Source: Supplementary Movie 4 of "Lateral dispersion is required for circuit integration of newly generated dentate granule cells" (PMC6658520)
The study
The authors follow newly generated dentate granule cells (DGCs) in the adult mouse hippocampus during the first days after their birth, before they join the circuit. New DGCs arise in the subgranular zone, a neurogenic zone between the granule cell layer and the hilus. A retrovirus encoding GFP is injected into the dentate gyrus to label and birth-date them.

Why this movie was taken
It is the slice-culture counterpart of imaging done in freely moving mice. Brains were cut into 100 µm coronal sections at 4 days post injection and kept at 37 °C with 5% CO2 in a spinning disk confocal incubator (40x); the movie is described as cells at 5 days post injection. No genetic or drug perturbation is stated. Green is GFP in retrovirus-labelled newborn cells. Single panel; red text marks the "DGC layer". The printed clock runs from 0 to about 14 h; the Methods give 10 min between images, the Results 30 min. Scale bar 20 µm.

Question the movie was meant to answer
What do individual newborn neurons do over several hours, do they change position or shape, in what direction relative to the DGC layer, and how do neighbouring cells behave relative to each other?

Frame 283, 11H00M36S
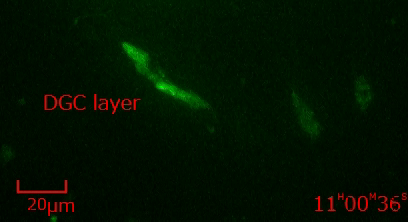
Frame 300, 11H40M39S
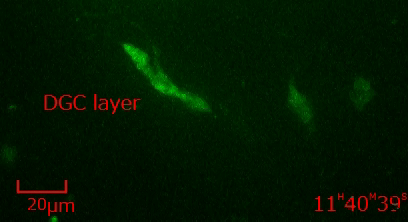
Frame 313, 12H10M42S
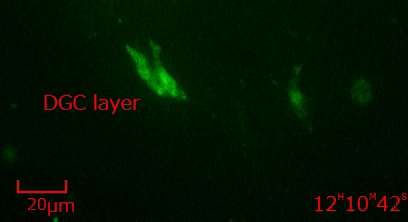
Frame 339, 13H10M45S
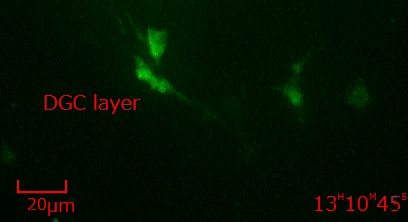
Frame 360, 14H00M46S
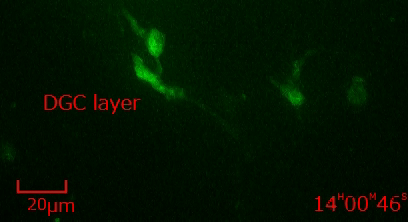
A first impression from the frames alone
The stalled leader draws in its front and builds up its rear as a neighbour overtakes it. Frames: the leader's last step is around 9h50. The partner reaches its tail by about 11h, draws level by 12h10 and is ahead by 13h10. During the pass the leader's front tip shortens while a long process becomes plain at its rear. By 14h that rear has filled into a broad lobe. Inference: contact along the flank, or loss of the path ahead, may repolarize the leader (contact inhibition of locomotion or competition for substrate). Reversal upon being overtaken is not explained by simple layer-directed migration. The leader had already stalled before contact, and the rear process may be an old trailing one that thickened, so the cause is open.

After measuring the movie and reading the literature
Overtaken young neuron slips back; tail is ambiguous
In one of the two overtakings in a single brain-slice movie, a stalled newborn neuron drew its front back by about 8 micrometres while a neighbour squeezed past, but the "new tail" that suggested a reversal follows a strand already visible before the pass and may belong to the neighbour.

What cannot be tested comes first: with one colour and no polarity marker, the owner of the rear process and the leader's polarity are open, and contacted and isolated cells cannot be compared. The one comparison available, the earlier pass in the same movie, went against a general effect. The retreat is thus 1 of 2 passes.

The file holds 85 distinct images ten minutes apart. The finding concerns the last pass, when a partner overtakes a stalled leader between about 11h and 13h. The front half of the observation is real. The leader's front moved back by about 8 µm between 11h30 and 13h30, with the same trend at three brightness thresholds and in a kymograph. Its bright body also ended 7-8 µm further back, near where it sat before its last forward step. Three landmarks stayed within about 2 px; others moved in conflicting directions, so a common drift does not explain it.

Several measurements count against a special response to being overtaken. The fainter front had already retreated 9 µm between 9h30 and 10h50, and a thin tip retreated 15 µm at 7h40-8h30 with the bodies apart. Only the bright body front held still until the pass. The front re-extended 1.6 µm by the end. In the earlier pass, the overtaken cell's front and centre did not retreat.

The rear half is weaker. A faint line on the path of the long process is present at 11h20-12h40, beyond the partner's tail, with a bead that stays put from 11h to 14h. Later the partner's thin neck ends on the lower cell near the lobe. The process, and perhaps part of the lobe, may be the partner's. The lobe brightens, but the outer edge does not advance. Reversal of polarity is not shown.

The other four movies are too coarse. The paper reports leapfrogging and some back-and-forth movement; its figure of this cluster stops at 6h30, and Supplementary Figure 2 is a fixed image. Reversal by branch choice is known in migrating interneurons; contact repulsion is a disputed idea. What is left as new is one measured retreat, cause unknown.

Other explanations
1. Spontaneous back-and-forth, the pass a coincidence. About 25%. For: front retreats of equal or larger size at 7h40-8h30 and 9h30-10h50; no retreat in the first pass; the paper reports some cells going back and forth. Against: only during this pass did the bright body front retreat and stay back.

2. Contact-triggered repolarization. About 10%. For: bright front retreats during the flank pass; the lobe brightens. Against: 1 of 2 passes; front re-extends from 13h40; rear edge does not advance; process not new; no reversal seen. Polarity untested.

3. Passive displacement by the squeezing partner: overlaps with the main explanation, not separable here.

4. Identity swap. About 5%. Bodies merge 10h10-13h00; the two arms can be followed by eye from 11h30.

5. Drift or scaling. About 5%. Three landmarks fixed within 2 px, others move in conflicting directions; same trend at three thresholds.

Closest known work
Nearest opened: PMC6658520 (source): leapfrog and back-and-forth dispersion, same movie; left as new is only the measured retreat of one overtaken cell in a part of the movie not figured.
PMC10695954 (opened): migrating interneurons form a branch at the soma or swelling, the centrosome selects it and the old leading process retracts, including polarity reversals. Differs: cell type, no overtaking.
PMC7642122 (opened): migrating interneurons repeatedly extend and retract leading branches. Same process cycling; no contact test.
PMC9150848 (opened): cites Villar-Cerviño 2013 for contact repulsion of Cajal-Retzius cells and says its own data did not show it. PMC3569744 could not be opened.
PMC4552721 (abstract only): contact inhibition in neural crest.
PMC5532600 (abstract only): swelling in the leading process of cortical neurons.

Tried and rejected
Automatic soma peak during overlap: failed, not used for timing. Flux split: fits stable identities, cannot assign thin processes. Tail ridge in single frames: 4-12 units vs a null of 0-5, marginal; averages used. First-pass comparison: no retreat, against a general effect. My earlier statement that the front did not retract before the pass holds only at the brightest threshold and was narrowed. My earlier statement that all landmarks stay within 2 px was too strong and was replaced by the list in a check. The bead could be static debris. 9 literature searches found no paper on the fate of an overtaken newborn granule cell.

